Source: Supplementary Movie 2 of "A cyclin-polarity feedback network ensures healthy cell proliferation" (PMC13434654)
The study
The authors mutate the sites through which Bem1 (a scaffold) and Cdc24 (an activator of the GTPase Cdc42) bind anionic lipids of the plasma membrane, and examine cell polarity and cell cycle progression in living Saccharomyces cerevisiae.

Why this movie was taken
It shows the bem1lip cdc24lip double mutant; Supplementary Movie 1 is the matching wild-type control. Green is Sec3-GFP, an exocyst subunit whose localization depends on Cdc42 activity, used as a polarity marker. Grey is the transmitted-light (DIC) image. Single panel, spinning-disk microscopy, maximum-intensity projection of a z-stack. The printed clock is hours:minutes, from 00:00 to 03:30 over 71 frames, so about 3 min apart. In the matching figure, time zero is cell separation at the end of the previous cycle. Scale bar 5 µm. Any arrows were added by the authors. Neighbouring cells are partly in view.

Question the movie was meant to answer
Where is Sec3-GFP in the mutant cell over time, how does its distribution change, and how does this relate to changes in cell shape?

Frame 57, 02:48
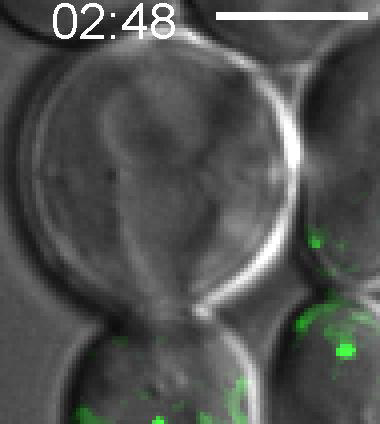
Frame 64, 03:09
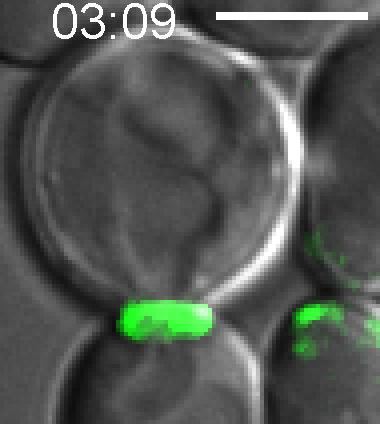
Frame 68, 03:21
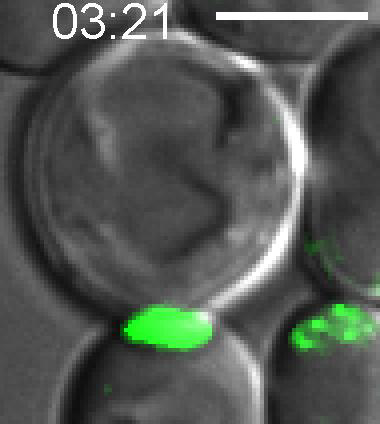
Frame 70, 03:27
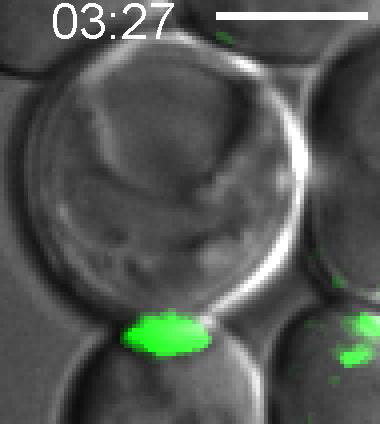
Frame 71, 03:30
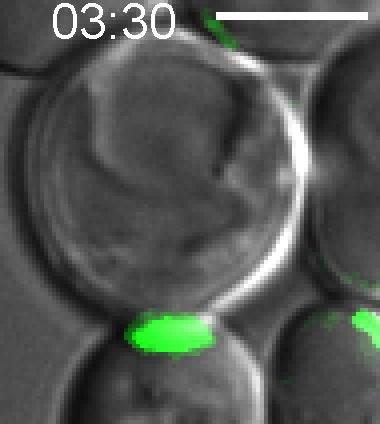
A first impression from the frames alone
The new daughter repolarizes strongly beside the division site while visible mother cortex has only weak signal. The lower cell was the bud seen growing from 00:57, so it is the daughter. By 03:12 it holds a strong Sec3 patch next to the old division site, about 30 minutes after the division bar dispersed, whereas the visible mother cortex shows only dim spots. This reverses the usual order, in which mothers polarize first and daughters have a longer G1, and the order described in the wild-type companion notes. If general, lipid-binding loss may affect mothers and daughters differently, or this daughter may already be large enough to pass Start. The mother could hold a strong patch outside the field.

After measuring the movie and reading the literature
Early daughter polarity patch; mother mostly unseen
In one mutant yeast pair at the movie's edge, the new daughter shows a bright, shifting polarity patch beside the old division site soon after division, but only about a third of the mother's outline is in view, and the paper's own counts show that mutant mothers on average still polarize well before daughters.

The test this claim needs, a view of the whole mother, cannot be run: only about a third of her outline is in the picture (rough circle fit). The order of polarization in this one pair is therefore unknown.

When a budding yeast divides, the mother normally polarizes first, while the smaller daughter spends longer in G1. The first reader noticed a neighbouring mutant pair that seemed to do the opposite.

The daughter's signal is real. The lower-right cell was the bud of the upper-right cell. The Sec3 bar between them disperses at 159-162 min. From 186 min a compact, bright patch stands on the daughter's cortex beside the division site, enlarges, then shifts or splits and meets the image edge. The visible mother cortex carries only faint spots.

It is not a fresh start from a dark cortex. Sec3 was already on the daughter's side of the bar before it dispersed, and it persisted as an arc that at frame 59 was larger than the first compact patch. Daughter-side Sec3 near the division site also occurs in wild type, more weakly by eye, while the mother is already budding, and in another mutant pair whose mother already has her own patch.

The paper supplies the population test. In Supplementary Fig. 5c, mutant mothers polarize Sec3 at about 30 min (n=54) and daughters at about 83 min (n=41), against 14 and 39 in wild type (graph readings). Both are delayed about twofold and the order is kept. This used the Bem1-degron version; the movie shows the constitutive mutant. A general reversal or a special effect on daughters is not supported.

Single pairs may still invert. Of two other mutant pairs, one is daughter-first: in Movie 5B the smaller cell gains Myo1 at 1:33, the mother at 1:45, although her spindle poles separated at 1:24. The other, Movie 8C, the only one with Sec3, is mother-first. Both wild-type pairs are mother-first. With the published spreads, and assuming independence, about 9% of pairs should invert by chance (inference).

Best explanation: Sec3 left on the daughter side from cytokinesis, plus new recruitment, makes an early unstable patch of the kind the paper describes. Seen: the patch, the preceding arc and the cropping. Untested: the source of the Sec3, the mother's state, and any role of birth size. Only within-pair order is unscored in what I read, and my reading was partial: Figs. 2-6 were not opened. The finding is mostly ordinary.

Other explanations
Probabilities are exclusive of the best reading.
1. True daughter-first order in this pair, by chance or biology: about 20%. For: weak visible mother cortex; Movie 5B, where the smaller cell (taken as daughter from size and the authors' arrows on the other cell) gains Myo1 at 1:33 and the mother at 1:45, though the mother's spindle poles separated at 1:24. Against: mother mostly unseen; Movie 8C mother-first, with a mother patch at 3:10 and a daughter patch clear of the division site only at 4:15. If the plotted times (30±18 and 83±35 min) were independent and normal, about 9% of pairs would invert by chance (inference), so no new mechanism is needed.
2. Pure post-division secretion for cell separation: about 15%. Fits location; fits poorly with later brightening and shifting.
3. General reversal or daughter-specific effect of lipid-binding loss: about 2%. Against: Supplementary Fig. 5c means about 30 min (mutant mothers, n=54) and 83 min (mutant daughters, n=41), wild type 14 and 39; both rise about twofold and order is kept (my graph readings; degron strain).
4. Large birth size letting the daughter pass Start: not testable; fitted diameter about 5.6 µm from a short arc, no Whi5 marker. It would be a cause of rival 1.
5. Display or projection artefact: about 3%; signal persists over nine frames.

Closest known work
Nearest: PMC13434654 (opened; source). Same mutations and marker, mother and daughter times plotted, normal order on average; what is left as new is only within-pair order, not scored in what I read. PMC2756959 (opened in passages): longer daughter G1 from small size plus Ace2/Ash1; at equal size the daughter-mother delay is 8±1 min in glucose; no polarity mutants. PMC3582507 (opened in passages): Gps1 sustains Rho1 polarity and blocks premature Cdc42 at the division site, Sec3-GFP imaged at the neck; not this mutant or question. PMC3577668 (opened in passages): diploid daughters move Cdc42-GTP from division site to distal pole, some showing both; different ploidy. PMC4728132 and PMC5536948 (abstracts only): competition and switching between polarity sites.

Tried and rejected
Mother state from visible cortex: rejected, about 33% of outline visible. Abrupt repolarization: rejected, an arc precedes the patch and at frame 59 is larger than the frame-63 patch. Single smoothly drifting patch: not established, foci swap sides at frames 62-63 and split at 68. General reversal: contradicted by Supplementary Fig. 5c. Birth size: not testable. Automatic tracking in Movie 5B is confused by cell outlines; Myo1 onset was read from frames and agrees with a component appearing near x 99-103, y 250 at 1:36. Movie 8C region sums overlap neck and daughter, so only the mother's far cortex and the frames were used. Not run: paired scoring from uncropped fields, Whi5, source-data spreadsheet. Movies 3, 4, 6, 7 and 9-14 not opened.

